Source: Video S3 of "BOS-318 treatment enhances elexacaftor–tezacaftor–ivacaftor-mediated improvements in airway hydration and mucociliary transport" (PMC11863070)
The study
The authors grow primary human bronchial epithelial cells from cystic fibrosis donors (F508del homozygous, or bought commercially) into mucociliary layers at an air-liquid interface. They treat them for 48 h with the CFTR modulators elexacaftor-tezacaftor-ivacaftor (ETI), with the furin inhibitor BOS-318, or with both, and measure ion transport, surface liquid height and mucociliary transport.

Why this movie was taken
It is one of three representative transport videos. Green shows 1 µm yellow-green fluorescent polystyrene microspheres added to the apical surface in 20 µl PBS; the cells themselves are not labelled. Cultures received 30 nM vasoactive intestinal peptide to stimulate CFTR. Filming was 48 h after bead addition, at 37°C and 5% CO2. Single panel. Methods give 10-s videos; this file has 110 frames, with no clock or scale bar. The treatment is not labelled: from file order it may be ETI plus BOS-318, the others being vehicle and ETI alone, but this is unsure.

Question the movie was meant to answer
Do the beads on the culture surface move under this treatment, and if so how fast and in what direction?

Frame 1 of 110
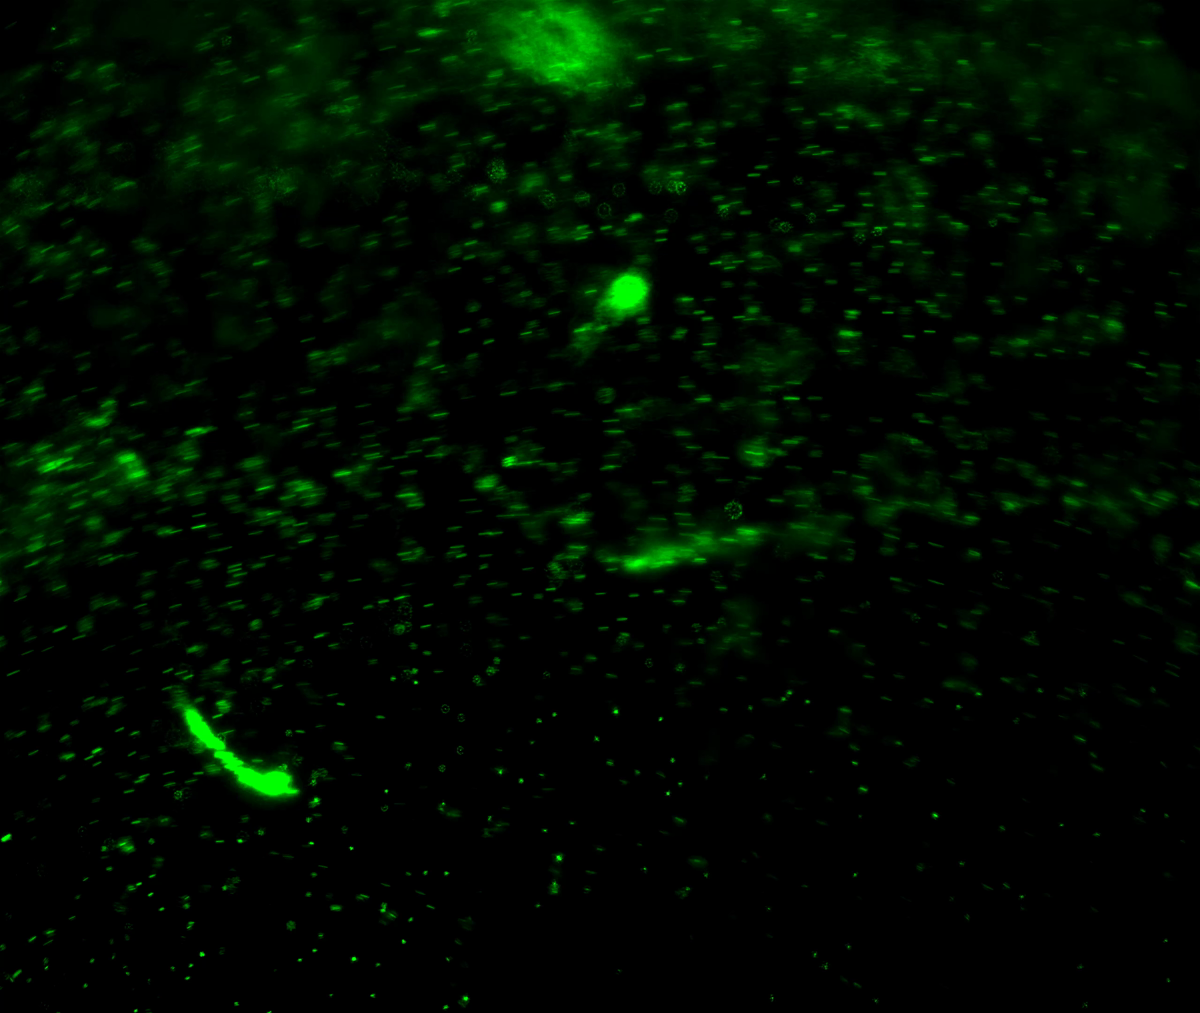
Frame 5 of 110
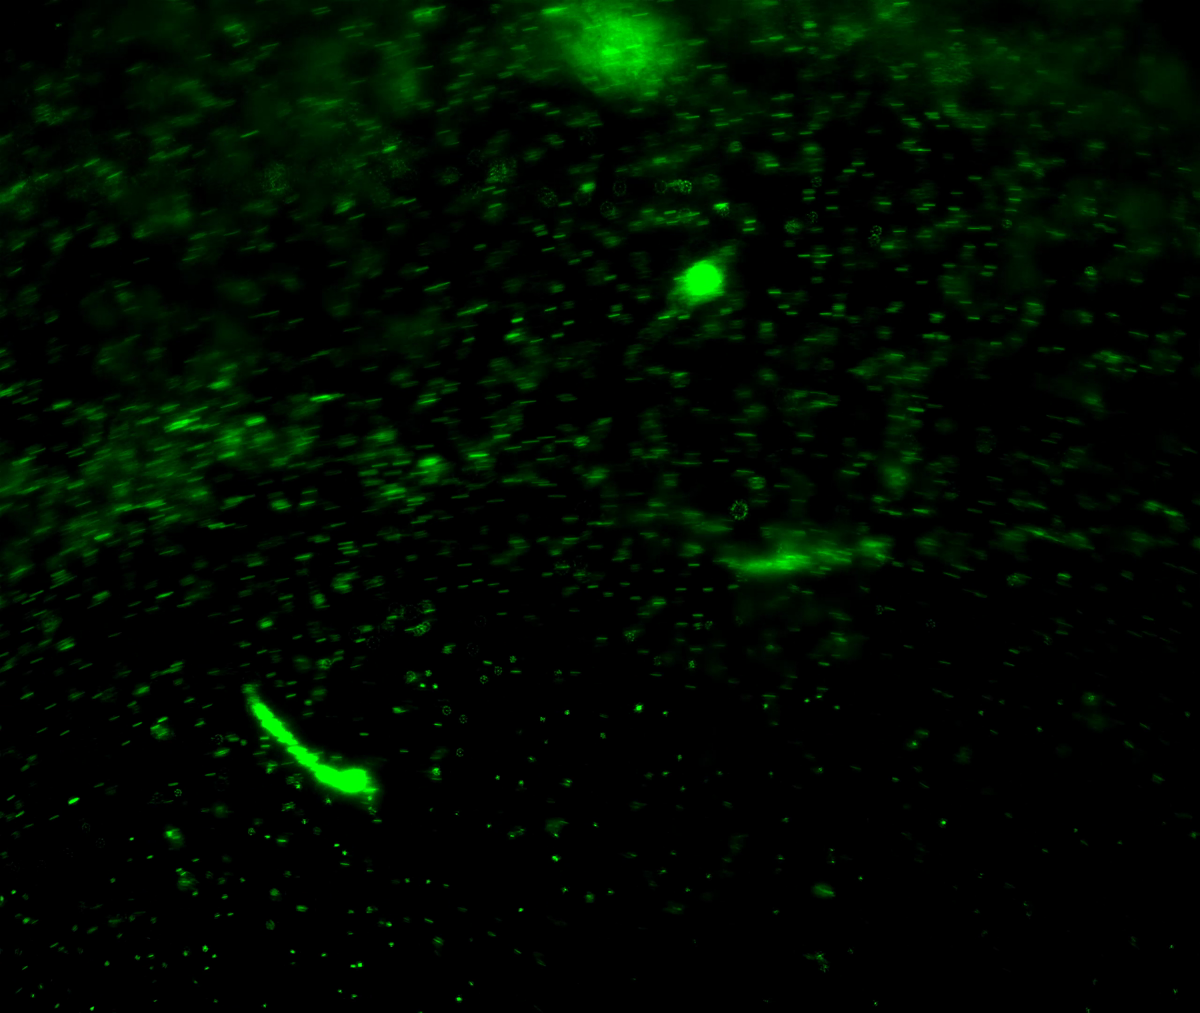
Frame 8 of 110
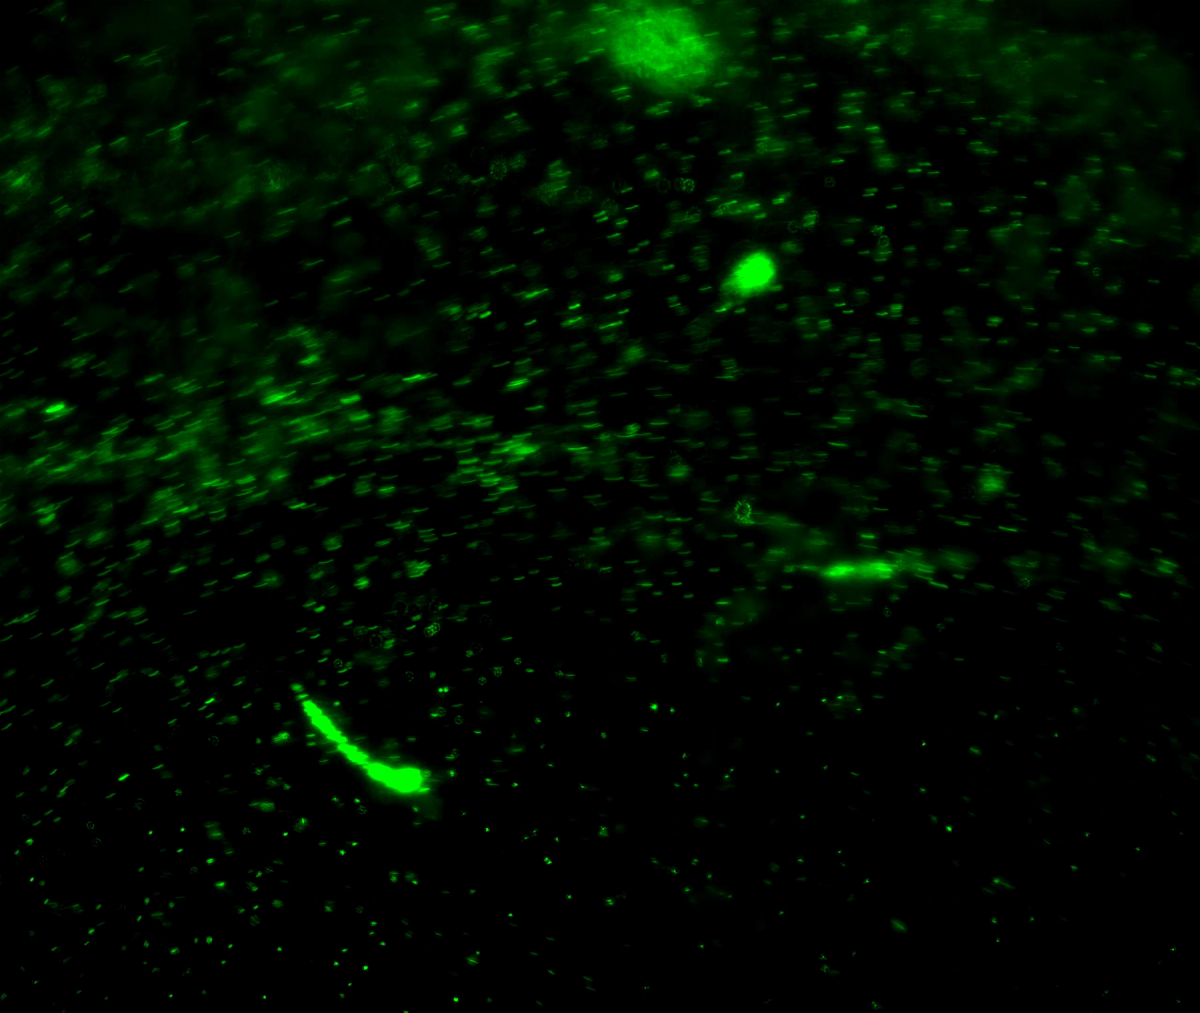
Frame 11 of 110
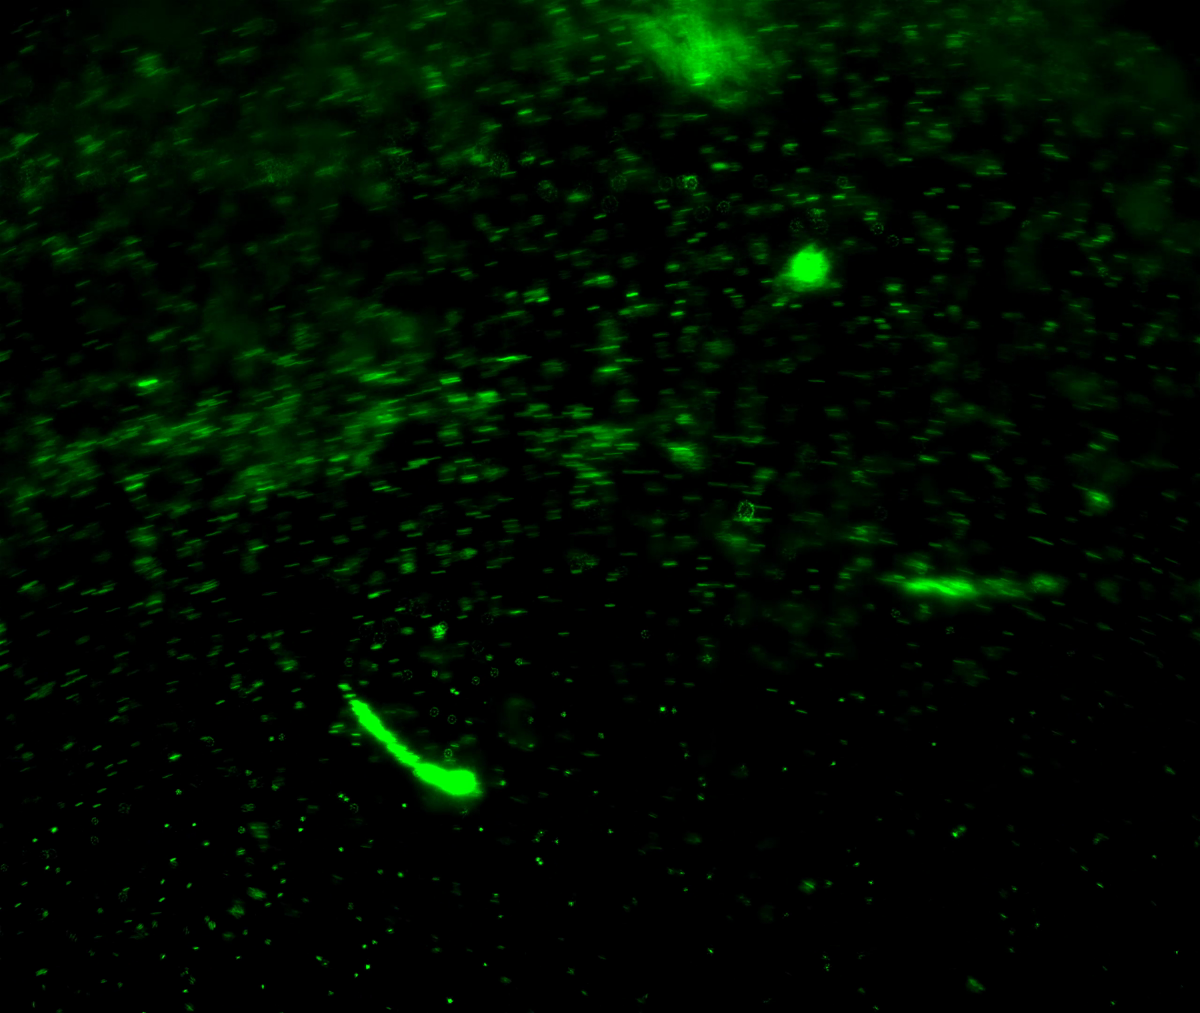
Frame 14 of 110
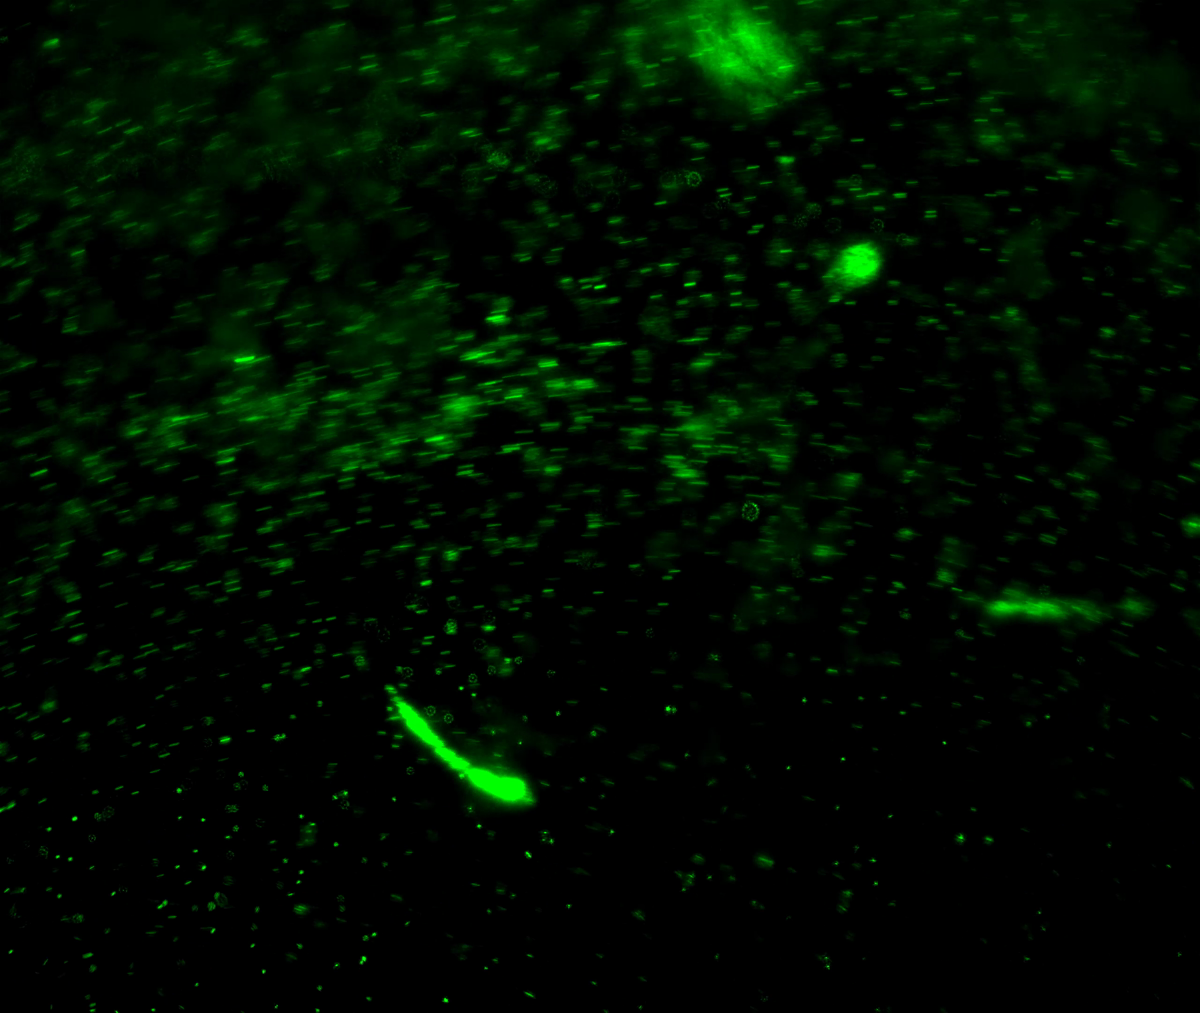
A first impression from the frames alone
Inner flow changes heading at a fixed place, as if the swirl's pivot migrates along the stream. Seen: in frames 1-17 the first strand crosses the inner upstream ground almost level and soon starts to sink. In frames 98-110 the small round clump crosses nearly the same spot climbing at about 30 degrees. Farther downstream the first strand descends at about 25 degrees (frames 39-56), whereas the loose beaded row crosses nearby ground almost level around frames 84-94. Both differences move the crest of the inner paths downstream. Farther out, the early round clump and the late second strand follow almost the same gentle slope, so the outer direction barely changes. Inference: the slow centre shifts, or its streamlines reshape, within one recording. Cilia should not reorient this fast, so a moving mucus load or changing liquid thickness is a better guess than altered beat direction. The notes placed a pivot but did not test whether it stays put. Angles are estimated from contact sheets, and the objects may ride at different heights.

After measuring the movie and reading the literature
Mucus swirl's inner flow turns within one clip
In one short film of beads on a treated cystic fibrosis airway culture, the inner stream on the upstream side of a large swirl climbs about 10 degrees more steeply at the end than at the start, so the flow pattern is not steady, but why it changed cannot be told from the film.

The downstream half of the picture remains unsettled, the cause is untested, and there is one culture. What is firm is upstream.

The film shows beads sweeping over the top of a large arch on a cystic fibrosis airway culture treated with ETI plus BOS-318. The first reader compared large objects and thought the inner flow changed heading at fixed ground. I tracked single beads. On the inner upstream side, heading rises in 16 of 17 places, by 10.1 degrees on average, from the first to the last fifth of the film; away from the first strand it rises in 15 of 16. The direction of motion streaks in single frames, measured separately, rises in 15 of 15 places, by 10.4 degrees. Adjacent early windows differ by only 0.3 degrees, and the culture did not drift. The first strand and late clump moved roughly as nearby beads did, though two other objects did not.

The reader's refutation was that height or speed explains the difference. Beads of equal speed turn, and the turn survives controls for focus and brightness. Yet the liquid in such cultures averages about 53 micrometres deep, so layers are possible and height was never measured.

Downstream, tracks of independent beads qualify in only three places, one rising and two falling, and streaks rise in 4 of 11. In the outer stream, 8 of 12 downstream places fall slightly, so the outside is nearly but not wholly steady.

Does the pivot migrate along the stream? My first answer was no; a stricter fit changes it. The inner pivot moves downstream by about 40 pixels with tracks and 87 with streaks, both intervals excluding zero, and some 370-420 pixels closer to the imaged ground. But it lies far outside the frame, its position dips before returning, and the outer pivot moves the other way. The reader's direction is supported modestly; 'the inner streamlines reshape' is safer.

The timing does not identify a cause. In one row the delay along the stream is undecided; in the other the turn travels downstream, faster than beads. A passing structure remains possible. Cilia were not imaged; published re-aiming takes a day for 35-40 degrees, so changing mucus load or liquid film is a guess.

Vehicle is motionless and ETI alone is slow and irregular, so neither can repeat the test. The source paper plots rates, liquid height, ion currents and meniscus stills, not heading. The nearest paper describes stable swirls. I found no such rapid reshaping in print, in a small search. It may be ordinary wobble.

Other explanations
1. Height swap: a different depth sampled late. For: ETI+BOS-318 liquid averages 52.7 um deep (Figure 2), leaving room for layers; several speed classes coexist; fast share changes (upstream 0.70 to 0.57); sharpness correlates with heading in 2 of 4 boxes. Against: same-speed beads turn; 3 of 3 upstream boxes turn with speed and sharpness controlled; heading depends on speed by only -0.63 to +0.38 deg per px/frame. Height not measured. About 0.15.
2. Structures carried by the stream. My first draft dismissed this too firmly. Change-point delay per 100 px: y600-720, -0.4 frames (95% -5.3 to 9.9), undecided; y720-860, 2.0 (0.6 to 3.5), travelling downstream but faster than bead transit (5-8); both -1.6 to 6.3. At 80 px, lags 0 and 6 correlate equally. About 0.15.
3. First strand's wake. Nearby early headings are low (-5, -13 at y720-860), yet 15 of 16 cells rise after exclusion. Partial contributor; about 0.03.
4. Second strand, entering near frame 69, deflects the flow: timing only, untested; a sub-case of the best explanation.
5. Drift or tracking error: <0.02. Rapid ciliary re-aiming: <0.03, untested.

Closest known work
Nearest: PMC5799192 (opened, passages): culture swirls up to the whole chamber, driven by circular ciliary order, described as stable circular movement, often at constant angular velocity. Same: swirl. Left as new: a roughly 10-degree inner change within one short clip, seen in one culture.
PMC7242329 (opened, passages): cilia reorient by at most 35-40 deg in 24 h; differs in timescale.
PMC4975472 (opened, passages): axisymmetric swirl model with start-up transients; fixed axis.
PMC13635642 (opened, passages): height-dependent speed in one direction; disorganised motion 2 h after bead addition, recovering by about 20 h. Closest for temporary direction change; here beads had 48 h.
Seven searches of titles and abstracts; absence is weak evidence.

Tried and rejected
Cross-correlation below y=700 mixed slow and fast beads, so tracks were used. Slow beads were erratic and few per box. Single-pivot model for the whole field fails. First-draft claims withdrawn: 'arches tighten on both sides' (downstream 1 of 3 up, streaks 4 of 11 up), 'pivot does not move along the stream', and 'simultaneous over 600 px' (delay undecided in one row, small but positive in the other). A step beat a line in 9 of 12 inner cells, so gradual change is not excluded.

